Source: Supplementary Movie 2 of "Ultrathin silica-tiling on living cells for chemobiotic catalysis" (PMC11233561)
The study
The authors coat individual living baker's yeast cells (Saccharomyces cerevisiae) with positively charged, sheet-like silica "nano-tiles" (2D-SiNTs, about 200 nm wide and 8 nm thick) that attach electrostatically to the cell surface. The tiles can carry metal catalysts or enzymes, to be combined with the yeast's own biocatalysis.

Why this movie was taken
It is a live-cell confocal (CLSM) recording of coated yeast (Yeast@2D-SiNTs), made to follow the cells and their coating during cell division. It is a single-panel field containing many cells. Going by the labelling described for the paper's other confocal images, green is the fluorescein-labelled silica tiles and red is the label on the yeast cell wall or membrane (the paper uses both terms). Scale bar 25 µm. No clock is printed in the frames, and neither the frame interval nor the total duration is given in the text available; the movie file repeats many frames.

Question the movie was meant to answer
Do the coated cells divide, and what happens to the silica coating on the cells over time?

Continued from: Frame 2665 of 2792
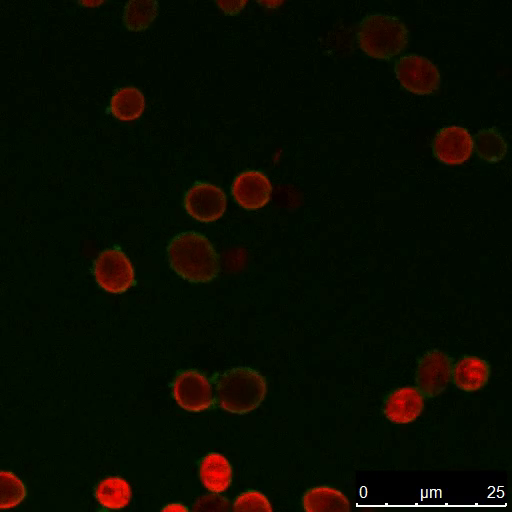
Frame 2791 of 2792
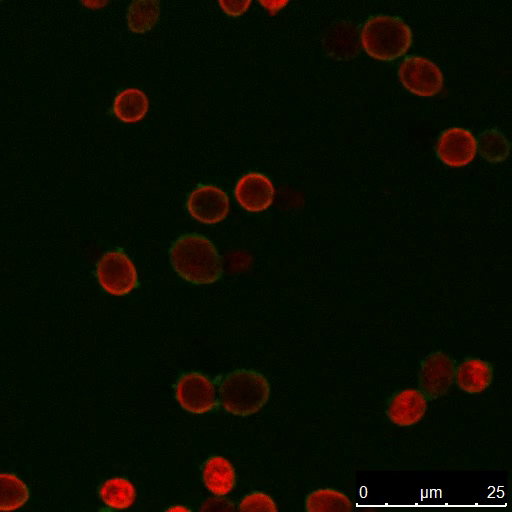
The coated yeast end the recording with growing buds but no completed division. The large mother's bud is now about 4.5 µm across, against about 2 µm at the start, and its tip lies about 3.5 µm farther from her centre; her neighbour's bud has gained about 2 µm in reach. Both changes accumulated over many intervals and through repeated focus changes, while the mothers did not enlarge, so this is real bud growth and my repeated 3 µm was too small. Neither bud shows a detectable tile fringe, as expected if their wall formed after coating. In this last interval the young bud on the isolated oval cell and the tile-poor body at the tip of the upper pair's lower cell each extend by a further half micrometre or so, which makes a new bud likely on both.

Mothers' envelopes sharpen mid-interval as tiles between the touching pair dim, then that pair softens as its clumps return, so those tiles were not shed. The tile fringe is dimmer on all measured mothers than it was at the start, by a broadly similar fraction, which fits bleaching of fluorescein better than shedding. The lower cluster's oval cell dims again but keeps its fringe.

The free specks still wander near the cells without sticking.

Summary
Silica tiles bind the negatively charged mannoprotein surface of budding yeast, forming a patchy outer mosaic. In budded yeast generally, growth is mostly confined to the bud [PMC4951512], so a stable coat should stay with the mother. No clock is available, so times are frame numbers.

At frame 1, two mothers carried small buds, and both grew. The large mother's bud widened from about 2 to 4 µm by frame 1597 and 4.5 µm at the end, and its tip moved from about 6.0 to 9.5 µm from her centre. The neighbour's bud widened from about 3 to 4.5 µm, and its tip moved from about 6.6 to 8.5 µm. Neither mother enlarged. Two cells that began without a visible bud probably made one: the isolated oval cell from roughly frame 860, and the upper pair's lower cell by frame 2275. A small unbudded cell also swelled slightly, from about 5.4 to 5.7 µm, perhaps G1 growth. No daughter visibly separated. The buds lacked a detectable tile fringe throughout, while the mothers kept theirs. Tile clumps between the touching pair faded and returned with focus. The strongly filled cell seen by frame 2275 drifted in.

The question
Partly. Coated yeast grow buds and probably start new ones, but this movie does not show a completed division. Frames 1, 1597 and 2791 are the best comparison: both original buds become broader and reach farther from their mothers, which remain coated. The gain is steady across repeated focus changes, while the opposite side of each mother does not move outward.

The coat largely stays on the mothers without visible mass shedding, and buds show no detectable tiles, although a dim coated cell in the same field does show them. The coat is therefore probably not passed on to new wall. Tile signal fell by about 27–42% on every mother measured at comparable focus. The similar fraction on all cells and the lasting clumps favour bleaching of fluorescein, but slow, even tile loss cannot be excluded. The growth rate cannot be given without a frame interval, and there are no uncoated cells for comparison.

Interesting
First, new buds probably emerge through coated walls. On the oval cell, the bud appears between two tile clumps that stay in place, and grows to about 3 µm. Buds might use coating gaps or displace tiles locally. Confidence that this bud is new is high, for the upper pair's lower cell moderate to high, and for the route through the coat low; timed z-stacks with a bud-neck septin marker would test this.

Second, the neighbouring bud's axis swings by roughly 30–35° over the movie while it stays beside its mother. About 13° of this came within a few tens of frames, near frame 630 and at steady focus. A flexible neck, or rolling of the whole pair, could explain this. The swing is clear but its cause is not; three-dimensional tracking with septin and septum markers would distinguish them.

Third, the lower cluster's round cells stay strongly filled while many mothers are ringed. Their membranes may be damaged, but dye uptake by living cells is possible. Confidence in a real difference is moderate to high, in damage low. A viability dye plus regrowth tracking, with uncoated controls, would test it.

